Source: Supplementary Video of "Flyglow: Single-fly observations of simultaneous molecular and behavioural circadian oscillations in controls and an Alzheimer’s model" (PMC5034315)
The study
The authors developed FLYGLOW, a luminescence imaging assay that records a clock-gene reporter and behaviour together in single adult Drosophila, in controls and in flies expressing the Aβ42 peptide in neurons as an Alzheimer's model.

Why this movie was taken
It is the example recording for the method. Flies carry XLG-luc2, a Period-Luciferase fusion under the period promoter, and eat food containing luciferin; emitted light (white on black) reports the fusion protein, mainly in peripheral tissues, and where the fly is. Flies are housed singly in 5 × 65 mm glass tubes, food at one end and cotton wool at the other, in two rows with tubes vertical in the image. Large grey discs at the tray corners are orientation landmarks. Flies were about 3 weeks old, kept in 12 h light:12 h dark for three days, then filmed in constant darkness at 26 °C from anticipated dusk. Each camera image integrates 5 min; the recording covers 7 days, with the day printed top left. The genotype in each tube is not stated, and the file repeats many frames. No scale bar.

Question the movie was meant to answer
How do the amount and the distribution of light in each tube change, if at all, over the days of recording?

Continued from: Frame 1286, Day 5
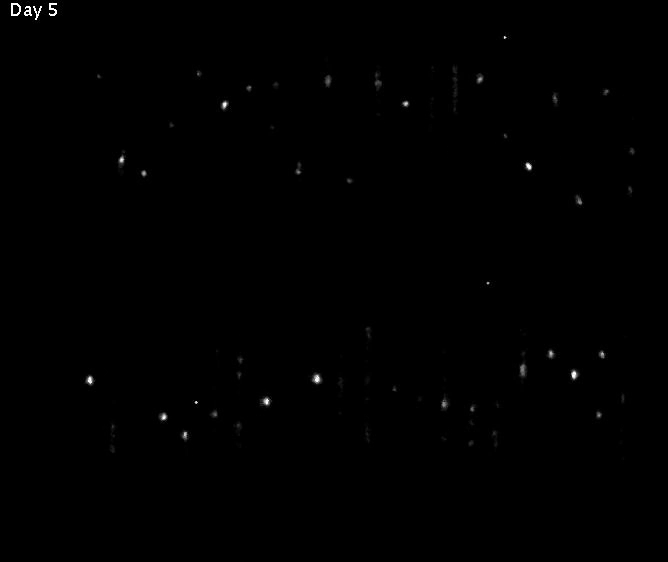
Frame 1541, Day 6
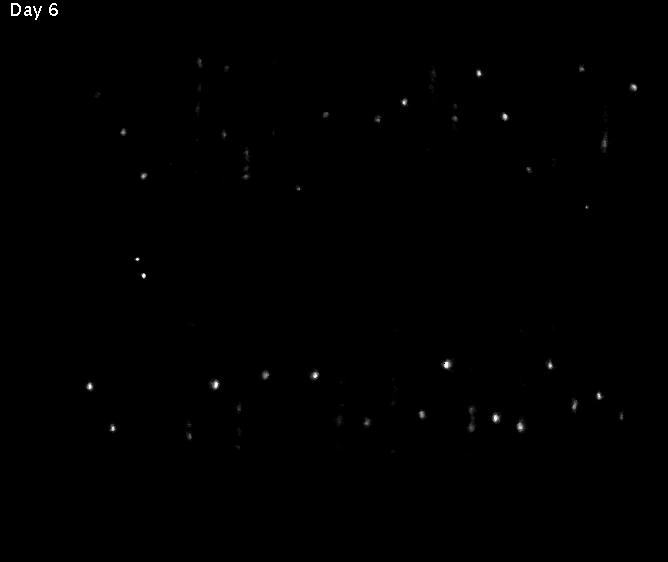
The flies kept their daily program through a fifth day change without light. Lower-row walking gave way to mostly compact rest, rose again to about ten tubes late in Day 5, then subsided early in Day 6. That evening-type bout followed by rest fits pacemaker neurons still running together. About five lower-row flies now walk or pause in chains, 8 h into Day 6. This looks like the morning bout, weaker and earlier than on Day 5, as a period somewhat under 24 h would place it.

Many upper-row flies brightened as compact spots late in Day 5, while the lower row walked, but most were dim within a few hours of the label change, in early subjective night. This does not fit my simple picture of PER-luciferase rising through the subjective night; feeding during the active phase, or a peripheral period shorter than the behavioural one, could shift the light earlier.

The last upper-row fly still changed place in most 20-minute samples, only slightly less often early in Day 6, so its rest remains fragmented. The seventh upper-row fly lost nearly all its light early in Day 6, then flickered back only dimly.

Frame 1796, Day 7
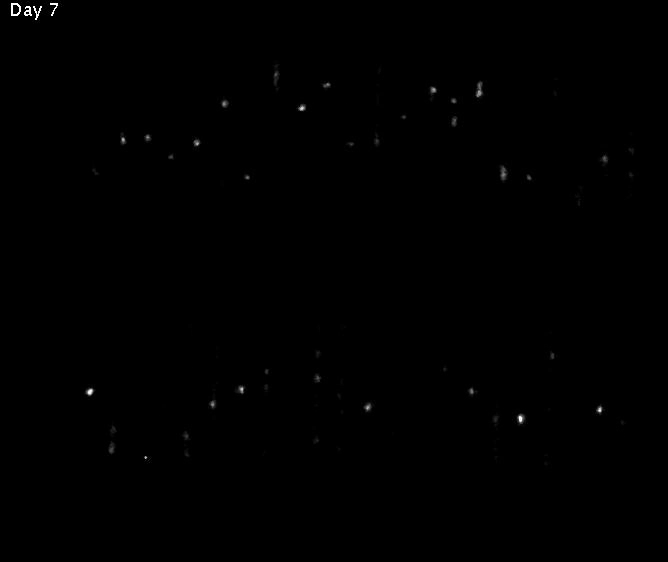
The flies still run their daily program into a seventh day of darkness, so their brain clocks have not visibly lost rhythm. Lower-row walking rose to about a dozen tubes late in Day 6, 4 to 5 h before the label changed, then gave way to mostly compact rest. About eight lower-row flies now walk or pause in chains, many faintly, 5 to 6 h into Day 7. Evening peaks have come about 23.4 h apart since Day 1, so the free-running period is slightly under 24 h.

Peripheral cells still make working PER-luciferase, but output has shrunk: each row's summed light now averages little more than a third of its Day 1 level, and its daily swing is shallow. Luciferin consumption is known to lower the signal of XLG-luc flies in darkness (PMC6085321); damping or desynchrony of peripheral clocks and ageing could add to it. Light peaked near the evening bout and fell after it, so feeding probably shapes what swing remains.

The seventh upper-row fly moved for the last time early in this interval. It now sits low in its tube with a glow that has slowly climbed from near zero. In other work a third of XLG-luc flies in darkness brightened before death (PMC6085321), so it may be dying. The images cannot identify Aβ42 flies.

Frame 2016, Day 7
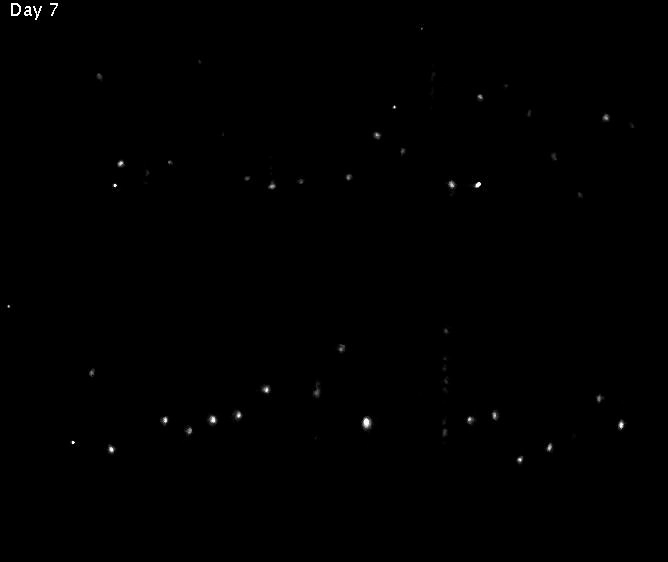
Activity is giving way to rest again as the seventh day in darkness ends. Lower-row flies took staggered bouts, with about five or six walking at a time, centred 5 to 6 h before the day's end, and now all but two or so leave compact spots. The evening peak has moved about 3 h earlier against the labels since Day 2, supporting a period under 24 h. It is also lower than late in Day 6, so individual clocks may be drifting apart, or the flies weakening.

Substrate supply still seems to shape the light. One mid-row lower fly dimmed, walked its tube with its strongest light at the lower end, then rested higher up as that row's brightest spot, as a meal followed by departure would predict. Its faint neighbour stayed in one place, brightened a little, then faded from view, so it may be dying, or simply not feeding. The seventh upper-row fly has not moved all day, and its glow has stopped climbing. Most upper-row flies rest dimly, and a few are bright. Peripheral PER-luciferase therefore still works after a week, but summed light shows only a faint daily swing.

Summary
Each fly carries brain pacemaker neurons that time walking and peripheral clocks whose PER-luciferase glows when supplied with luciferin, ATP and oxygen. During the first subjective night, light often faded during rest, in some flies halving within an hour, and rebounded after movement, too abruptly to be new PER synthesis, so substrate supply, probably feeding, drives many jumps. Beneath the jumps both rows share a daily cycle. Summed light fell by about half in the first subjective day, peaked about 5 h into the second night, and cycled again each day with shrinking swing. Lower-row flies walked in a large bout before each anticipated dusk and usually a smaller one before dawn, then rested; evening peaks came about 23.4 h apart, so the rhythm is free-running. Light peaks came only about 22 h apart, moving from after dusk to before it. Over the week each row's light fell to about a third.

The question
Both amount and distribution change. Distribution: flies switch between compact spots and tube-length streaks, in two daily bouts in the lower row and less regularly in the upper. Amount: summed light rises and falls daily in both rows, with a roughly twofold swing at first and little by Day 7, on top of a decline to about one third. The background glow had almost vanished early in Day 2, so it cannot explain the later decline, which probably reflects luciferin consumption (as reported for XLG-luc flies, PMC6085321), damping or ageing. Bright spots saturate the display, so early totals are underestimates. Early peaks fall in subjective night, as PER should; later ones coincide with evening activity, so feeding may contribute. Genotypes are not given, so any Aβ42 effect remains unresolved.

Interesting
The upper row's light cycles as strongly as the lower's, yet its walking hardly does: about a quarter of its flies show even a modest daily walking rhythm, against nearly all in the lower row. Clock and behaviour can thus come apart. Aβ flies elsewhere lose behavioural rhythm while their central molecular clock continues (PMC3974455), so the upper row might carry Aβ42, but that is a guess; age or tray position could do it. I am fairly confident of the difference, not its cause. Knowing the genotypes, or randomizing tubes between rows, would decide.

Light recovery after activity suggests that luciferin intake limits the glow, so meals could masquerade as clock output. On Day 1 about 60 to 70% of sudden recoveries occurred in the lower two-fifths of the tube, where flies otherwise spent under half their bright time, which fits food at that end. I am fairly confident of the association, less of feeding as its cause. Infrared filming, or a constitutive luciferase, would test it.

One mid-row lower fly never moved; its glow decayed smoothly, halving about every 12 h without a daily upswing, and vanished early in Day 3. It was probably dead or dying from the start, though decapitated XLG-luc flies elsewhere glowed only about 8 h (PMC6085321). One upper-row fly stopped moving midway through Day 6 and then slowly brightened, perhaps a terminal rise. Checking survival would settle both.

